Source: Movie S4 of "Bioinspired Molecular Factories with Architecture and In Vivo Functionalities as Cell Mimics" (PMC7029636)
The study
The authors try to build cell mimics from giant plasma membrane vesicles, which bud from the surface of cultured human HepG2 liver carcinoma cells when a chemical vesiculation buffer is added. Beforehand, the donor cells are given cargoes, such as synthetic nanocompartments, to test whether these can be passed on to the vesicles.

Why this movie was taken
It belongs to the tests with polymersomes, hollow polymer vesicles about 190 nm across (PMOXA-PDMS-PMOXA), filled with the dye sulforhodamine B (SRB) and fed to the donor cells before vesiculation. Green: Lck-GFP, a membrane-associated protein that the donor cells were made to overexpress. Red: SRB, marking the polymersomes. The text cites this movie for giant vesicles still attached to donor cells; nothing in the frames labels the donor cells. Confocal laser scanning microscopy, one panel with both colours merged. Scale bar 14 µm. The frame interval and total duration are not given, and no clock is printed.

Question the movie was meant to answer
Where is the red polymersome signal relative to the green-labelled giant vesicles, and how does it behave over time?

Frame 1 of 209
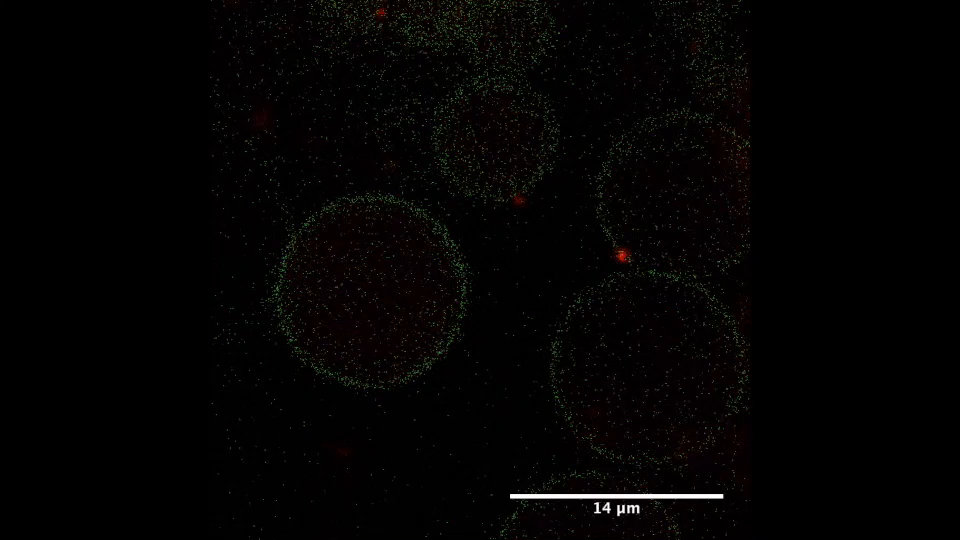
Giant plasma membrane vesicles are blebs that HepG2 cells shed when vesiculation buffer weakens the membrane's hold on the cortical cytoskeleton. Cytosol pressure probably inflates the freed membrane into a sphere, which carries native lipids, proteins and some cytosol but is generally devoid of the actin cortex (PMC5579168). Lck-GFP, which lipid anchors hold on the inner leaflet, marks that membrane. Donor cells probably took up the polymersomes by endocytosis, so a polymersome must get out of, or travel within, an endosome and enter a bleb before its neck closes. The movie tests whether SRB cargo makes that passage and whether it then moves freely, sticks to membrane or stays outside.

At the start, the vesicles are already inflated: Lck-GFP outlines four smooth spheres, about 8 to 12.5 µm across, around dim interiors. The diffuse Lck-GFP signal at the upper edge, which holds a sharp SRB spot of its own, may be donor cell or out-of-focus membrane; no attachment neck is resolved. The other sharp SRB spots lie at vesicle margins: one beside the smallest sphere, and the brightest on the upper of two touching neighbours, about 3 µm from their contact. One plane cannot say whether they are inside or outside. Fainter blurs lie in the medium and within the lower neighbour's outline. The weak luminal haze could be released dye, out-of-focus polymersomes or background. Each spot could be one polymersome or a cluster, since 190 nm is below the resolution limit.

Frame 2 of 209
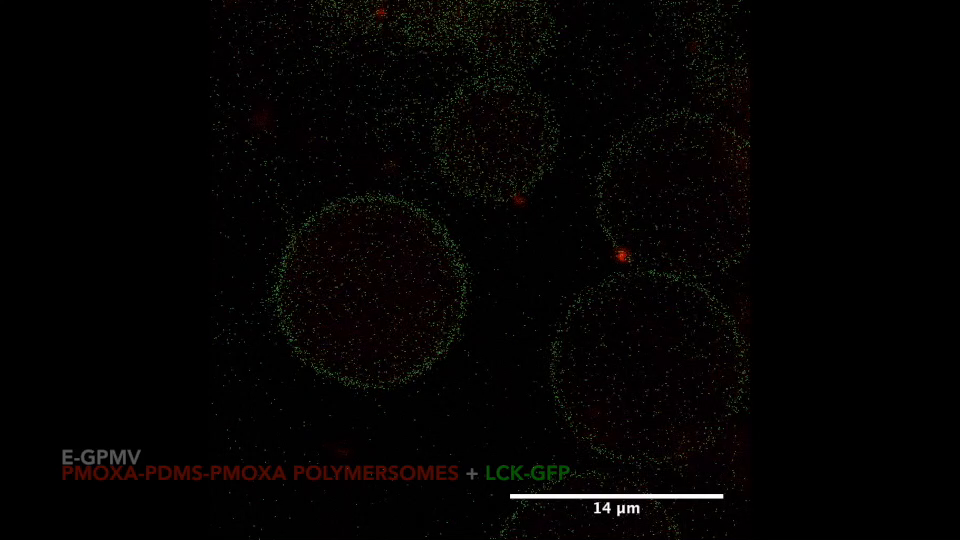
The vesicles and polymersomes show no biological change here. Each Lck-GFP outline keeps its size and place, and the SRB spots stay at the edge of the smallest vesicle and on the upper of the two touching neighbours. Even the fine speckle of the detector noise repeats, so this is the same scan held while a caption fades in. The stillness therefore cannot show that polymersomes are bound to membrane: a freely diffusing particle would look just as fixed in a repeated image.

The caption assigns the two signals to polymersomes and Lck-GFP and names the vesicles E-GPMVs, but that label does not show that any particular spot is enclosed. Later scans can test this: a particle loose in the lumen should wander until the membrane turns it back, whereas one attached to the membrane should stay at the rim or slide along it.

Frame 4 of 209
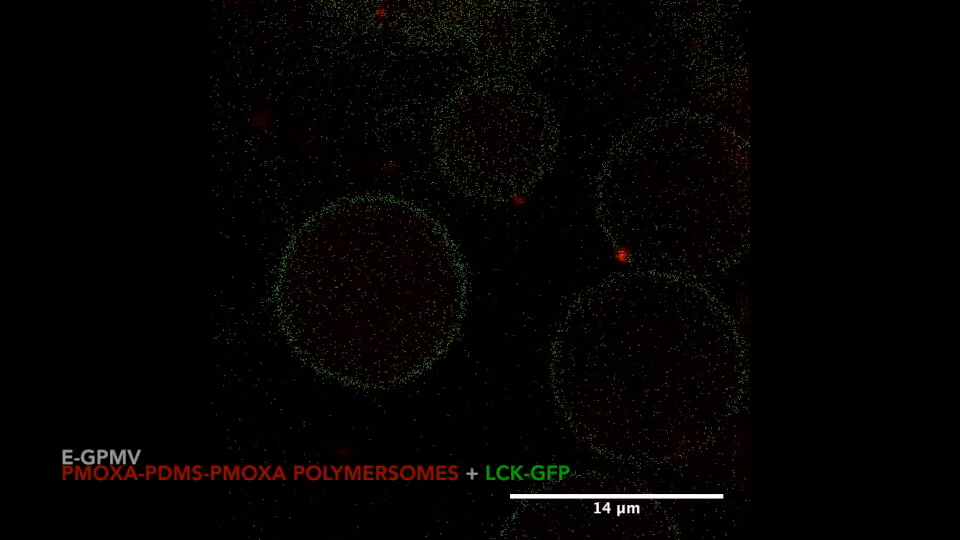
The vesicles and polymersomes again show no change: the Lck-GFP outlines and SRB spots stay put, and the noise speckle repeats, so this is still one held scan. It says nothing yet about whether the polymersomes move or are tethered.

The held image does help with the luminal haze noted earlier. Weak SRB signal fills both the large vesicle that stands apart from the others and the smallest vesicle to a similar level. Above the level of the medium, it is only about half as strong in the two touching neighbours, and the medium is darkest. Uniform background would not respect a membrane boundary, so at least part of this haze probably comes from inside the vesicles, either as dye released from polymersomes in the donor cells or as polymersomes too dim or out of focus to resolve. Uneven filling would fit each bleb enclosing whatever cytosol lay beneath it, but one faint scan cannot establish that, and sloping membrane could add to the signal in the smallest vesicle.

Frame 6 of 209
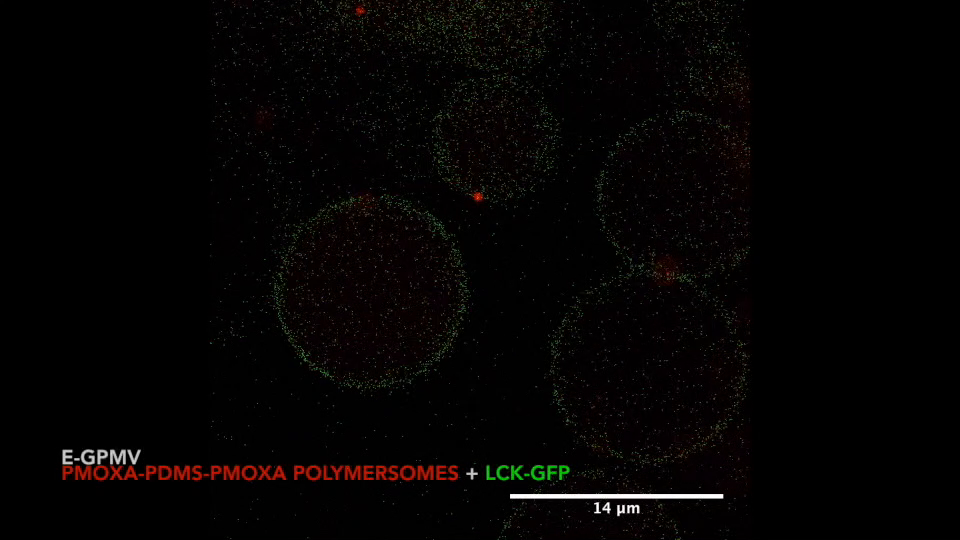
The SRB-bearing particles are now moving while the giant vesicles stay put, so the stationary phase was indeed one held scan. The Lck-GFP outlines keep their size and position, and one blurred SRB spot in the medium beyond the isolated vesicle also stays where it was, so bulk flow or stage drift dragging everything along is unlikely. Thermal motion is the likeliest cause: a free 190 nm particle in water should diffuse about 3 µm in roughly a second, though the scan interval is unknown.

If the spots are the same particles, the one at the smallest vesicle moved about 2.6 µm and is again at the rim, which fits sliding along the membrane or a chance return to it. The bright particle on the upper neighbour has probably shifted about 3 µm to that vesicle's contact with the lower one and left the focal plane, since a broad, dim spot now overlaps both outlines. Neither looks firmly anchored, but neither is shown to be enclosed. A faint spot has also appeared at the isolated vesicle's upper rim.

That vesicle's luminal haze persists in this independent scan, as does the smallest vesicle's, supporting genuine SRB signal inside them.

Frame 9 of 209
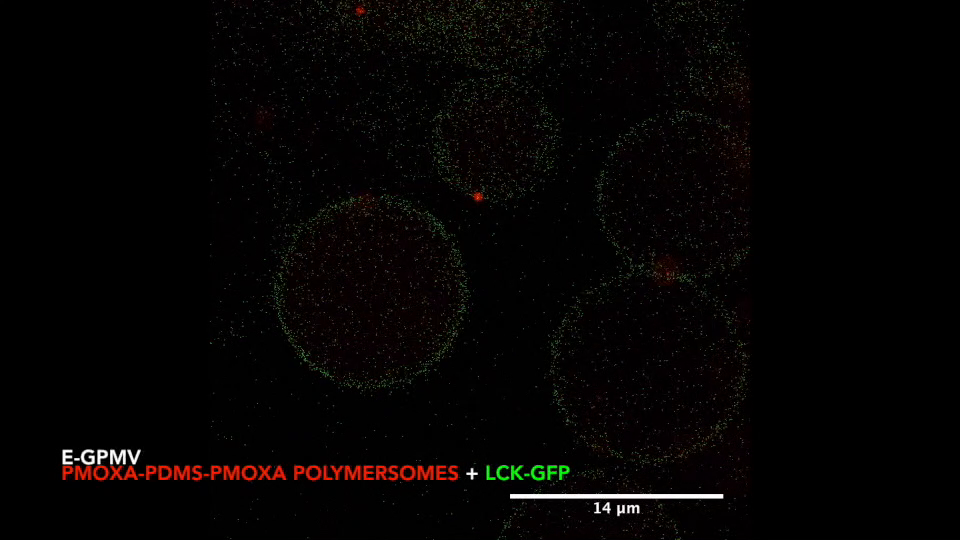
The polymersomes and giant vesicles show no new behaviour here. The SRB spots, the Lck-GFP outlines and even the noise speckle repeat, so this is very probably the second scan held on screen while the caption finishes brightening. The particle at the smallest vesicle has therefore not been shown to pause or bind at the rim, and the broad spot where the two neighbouring vesicles meet has not been shown to settle there.

The first scan was also held for several frames, so the 209 frames probably contain far fewer independent looks at the system. Polymersome motion will then appear as jumps between held scans, even if each particle diffuses smoothly in between. Whether a particle is enclosed has to be judged from where it lies across many scans: one trapped in a lumen should keep turning up inside the same Lck-GFP outline, whereas one in the medium should be free to leave.

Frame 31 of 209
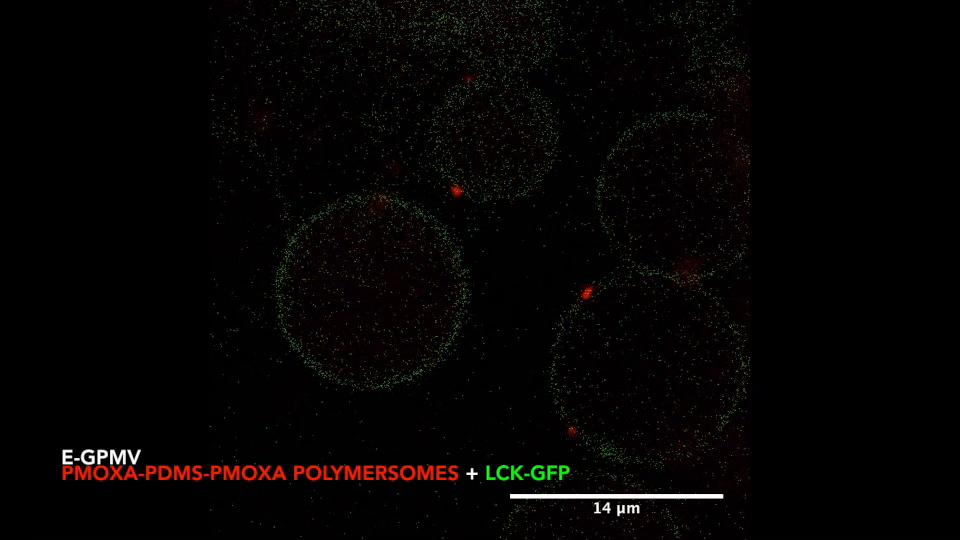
The polymersomes now look as if they wander over the giant vesicles' surfaces rather than freely through a lumen. Across several independent scans, most sharp SRB spots away from the diffuse Lck-GFP region lie at an Lck-GFP rim, and few appear in the open medium or deep in a lumen. One at the isolated vesicle seems to pass along its rim in steps of about 1.5 to 3 µm, while another stays within about 1.5 µm on the lower neighbour's rim. Loose membrane adhesion with lateral diffusion would explain this. Other sharp spots shift within the diffuse region.

At the smallest vesicle, an SRB spot spreads over the disc, then sharpens nearly 1 µm inside the rim's centre line before reaching it, as if crossing sloping membrane. At least two particles are there, so identities are uncertain. Spots lie on both sides of that broad rim, so neither face is favoured. No enclosure or entry is demonstrated.

The lower neighbour's membrane is not uniform either: an Lck-GFP-rich patch nearly 2 µm long appears on its rim, away from the contact, and moves about 3 µm along it. It could be a membrane domain, a fold or a small adhering vesicle; its motion would fit lateral mobility of the membrane.

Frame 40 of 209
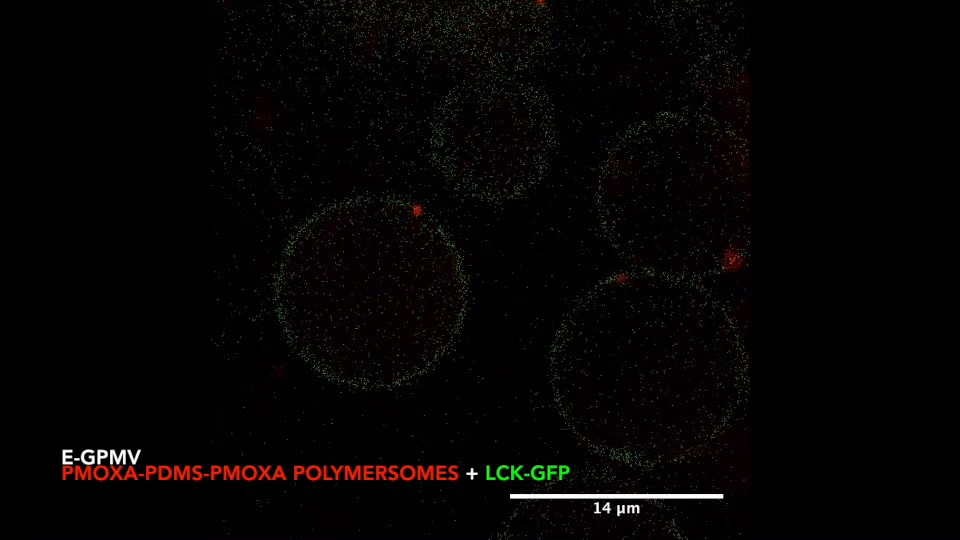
The polymersomes keep drifting along the vesicle membranes, strengthening the case for loose adhesion with lateral diffusion. The particle at the contact between the two neighbours sharpens close to it, then in the next scan lies about 3 µm away. If it is the same particle, it left the lower vesicle's membrane but stayed on the upper one's rim, so it was probably not glued between them. Meanwhile, a spot follows the lower vesicle's rim toward the contact by about 2 µm and then barely advances, dimming as if leaving the focal plane.

A sharp SRB spot now sits on the isolated vesicle's rim. It could be the faint spot seen there earlier, or a particle that crossed from the smallest vesicle, so transfer is not shown. This spot is centred on the Lck-GFP line, so inner- and outer-leaflet contact are equally possible. The vesicles themselves hold their shape.

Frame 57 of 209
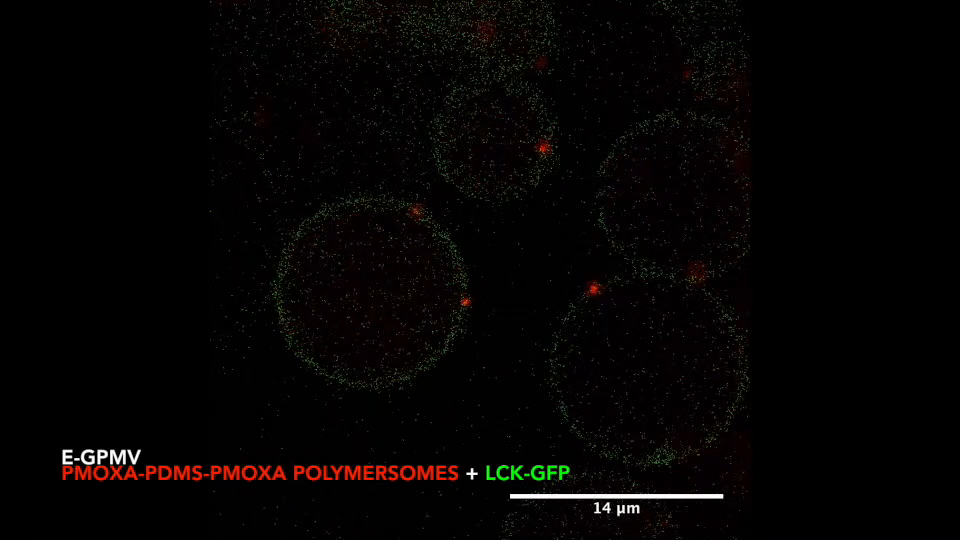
The polymersomes keep close to the vesicle membranes while moving, strengthening the case for adhesion with lateral diffusion. On the lower vesicle, one advances about 1 µm toward the contact, then reverses and follows the Lck-GFP rim away by about 3 µm over several scans, probably a random walk rather than transport. That vesicle's Lck-GFP-rich patch also creeps about 2 µm along the rim and then pauses, moving less than most SRB spots, as a larger membrane-bound structure might.

The isolated vesicle carries at least two SRB particles. The upper one fades and reappears near the same place, probably crossing the focal plane, while another comes into view on the side facing the lower vesicle and slides about 2 µm along the rim. Its separate appearance does not show transfer from another vesicle.

At the smallest vesicle, a bright spot appears on the rim, then lies about 0.6 µm inside it in later scans. That could mean enclosure, but the broad Lck-GFP band suggests a slice away from the equator, where a particle on sloping membrane would also appear inside. Spots also persist in the diffuse Lck-GFP region above it and may be donor-cell cargo, though no cell boundary is resolved.

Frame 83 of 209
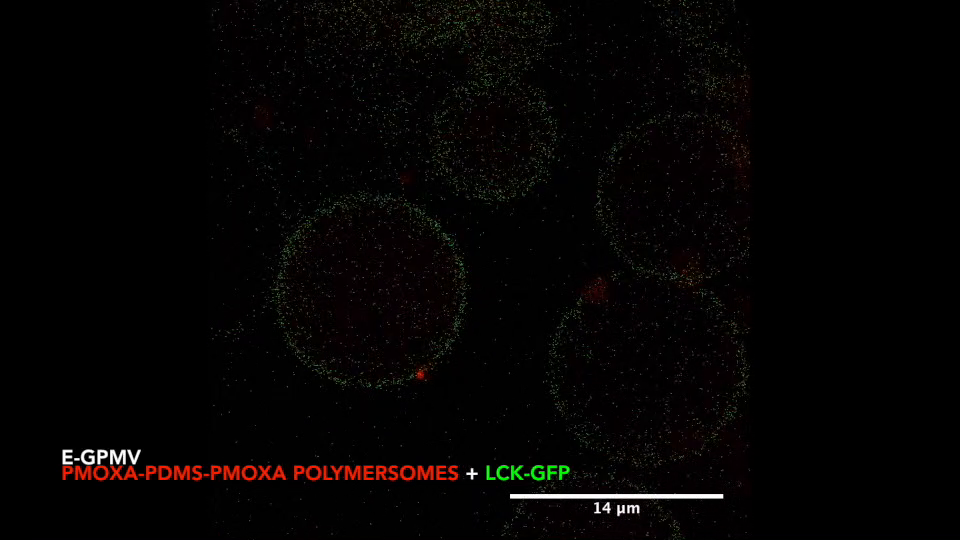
The polymersomes continue a back-and-forth walk along the vesicle membranes, as expected for loose adhesion without directed transport. On the lower vesicle, the SRB spot moves about 2 µm toward the contact with its neighbour, then returns about 3 µm and blurs. It goes missing in one scan while a bright spot sits on the upper neighbour's rim, nearly 3 µm past the contact, then a blurred spot is back on the lower rim. One particle would have had to jump about 8 µm each way, so two particles crossing the focal plane are likelier. The lower vesicle's Lck-GFP-rich patch stays within about 1.5 µm and then fades from the section.

At the smallest vesicle, the particle last seen inside the Lck-GFP band moves onto its outer edge, then fades. That weakens the enclosure reading I offered; binding to a sloping membrane fits better.

The isolated vesicle now has an SRB spot holding within about 1 µm on its rim, far from the earlier ones. A faint spot about 1.5 µm beyond its rim may be a detached polymersome or one out of focus. This vesicle's luminal haze persists without resolved particles, so it could be free dye.

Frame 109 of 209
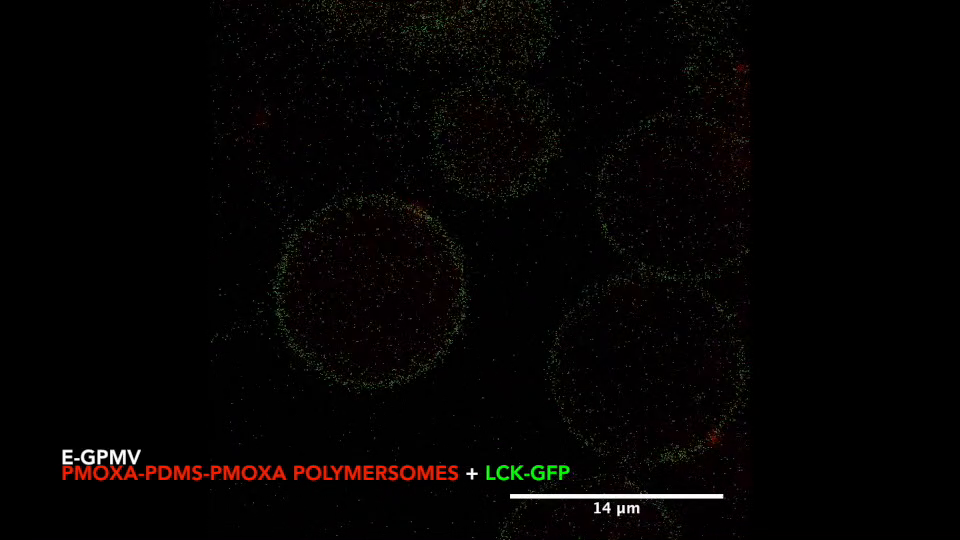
The polymersomes are still diffusing along the vesicle membranes, and the isolated vesicle gives the clearest example. One SRB spot follows its rim one way by about 2 µm, then reverses over a similar distance. If the lower spot is a single particle, it climbs about 6 µm along the same rim toward the smallest vesicle before fading, with one scan lost midway. This independent motion on one stationary membrane fits fluid adhesion, not flow or a fixed anchor.

On the lower vesicle, the bright particle moves about 4 µm to the contact with its neighbour, then stays within about 0.8 µm for three scans before vanishing. The narrow wedge, where it could touch both membranes, may briefly slow it. The SRB spot later seen on that vesicle's far side is about 12 µm away and probably a different particle. The Lck-GFP-rich patch, absent from the section for several scans, reappears near where it faded, consistent with a lasting structure that moved out of focus.

A spot also comes into focus at the smallest vesicle's outer edge, shifts onto its rim, then disappears. No spot clearly roams a lumen or crosses a membrane, so the side remains open.

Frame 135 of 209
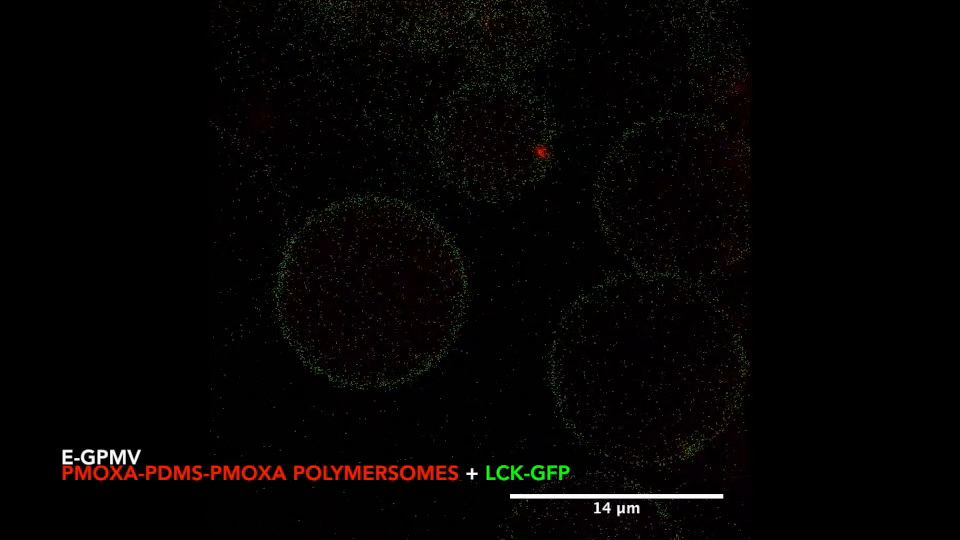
The polymersomes still roam over the vesicle membranes, but now a sharp SRB spot also appears in the medium about 2 µm beyond the isolated vesicle. One scan later, a fainter spot lies about 1 µm from its rim, then disappears. With no Lck-GFP membrane resolved around it, this is the clearest sign so far of an external pool, which could supply particles to the vesicles' outer faces. No landing is seen.

At the smallest vesicle, a spot slides almost 3 µm along the rim, blurs over the disc, then returns sharply to the same side. That path fits a particle crossing sloping membrane out of focus, although an excursion into the lumen would look similar. Two particles briefly sit on the isolated vesicle's rim and are lost by the next scan, while its luminal haze persists, so resolved rim particles do not explain that haze. Other spots pass along the upper neighbour's rim and over the vesicle contact before vanishing, suggesting brief residence in this plane rather than firm anchoring. The lower vesicle's Lck-GFP-rich patch creeps on by about 1.5 µm.

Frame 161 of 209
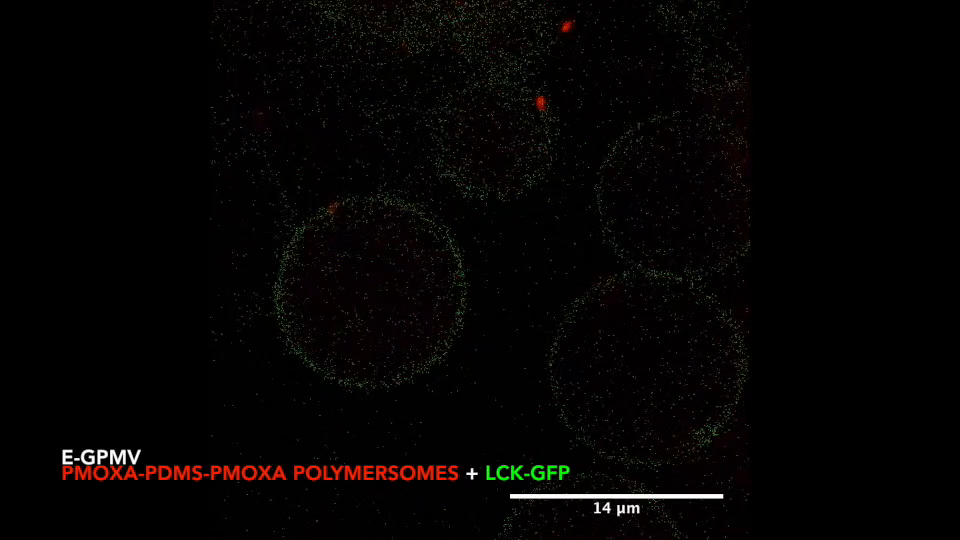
The polymersomes keep exchanging between focal planes as they wander over the vesicle surfaces. On the smallest vesicle, SRB is sharp at the Lck-GFP rim, blurs over the middle of the disc, sharpens at the rim, disappears for one scan and returns to move about 2 µm along it. A particle confined to a spherical surface should focus mainly where the optical section cuts the membrane; one free in the lumen should sometimes look sharp near the centre. This suggests membrane binding, but more than one particle could contribute.

On the isolated vesicle, a spot moves about 3.5 µm along the rim, then seems to retrace its path, again resembling a random walk. Another shifts roughly 3 µm along the lower neighbour's rim before vanishing, and that vesicle's Lck-GFP-rich patch wanders about 3 µm and part of the way back.

More SRB particles appear in the medium, including one between the isolated and smallest vesicles for two scans, strengthening the case for an external pool. None is seen to dock or cross, so outer-surface binding is plausible but unproven.

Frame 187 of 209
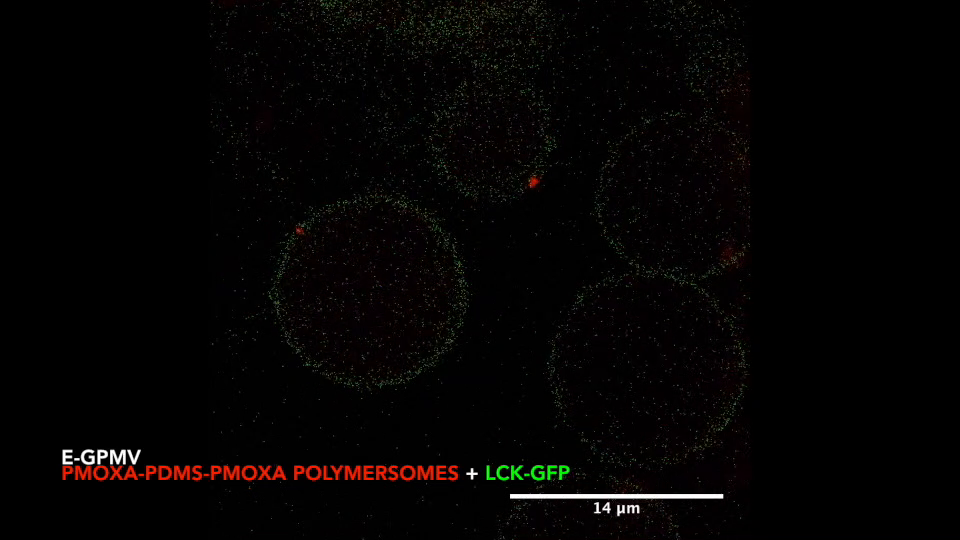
The polymersomes keep moving along the vesicle membranes, most clearly on the smallest vesicle. There, a sharp SRB spot backs up about 1 µm along the Lck-GFP rim, barely moves between two scans, returns and dims, and is then seen in two larger steps, about 2 and 3 µm, round to the side facing the lower vesicles. Uneven steps with a reversal fit a random walk on a fluid membrane.

A broad SRB blur over that vesicle's disc coexists with the rim spot in some scans, so at least two particles are present. The last steps could therefore join two particles, and the blurs over the disc need not be the rim particle out of focus.

On the isolated vesicle, a spot slides about 1 µm, fades, and one reappears farther along the same rim. Another polymersome appears for one scan in the medium, over 4 µm from that vesicle, reinforcing the external pool. No entry or docking is seen, and the vesicles stay intact.

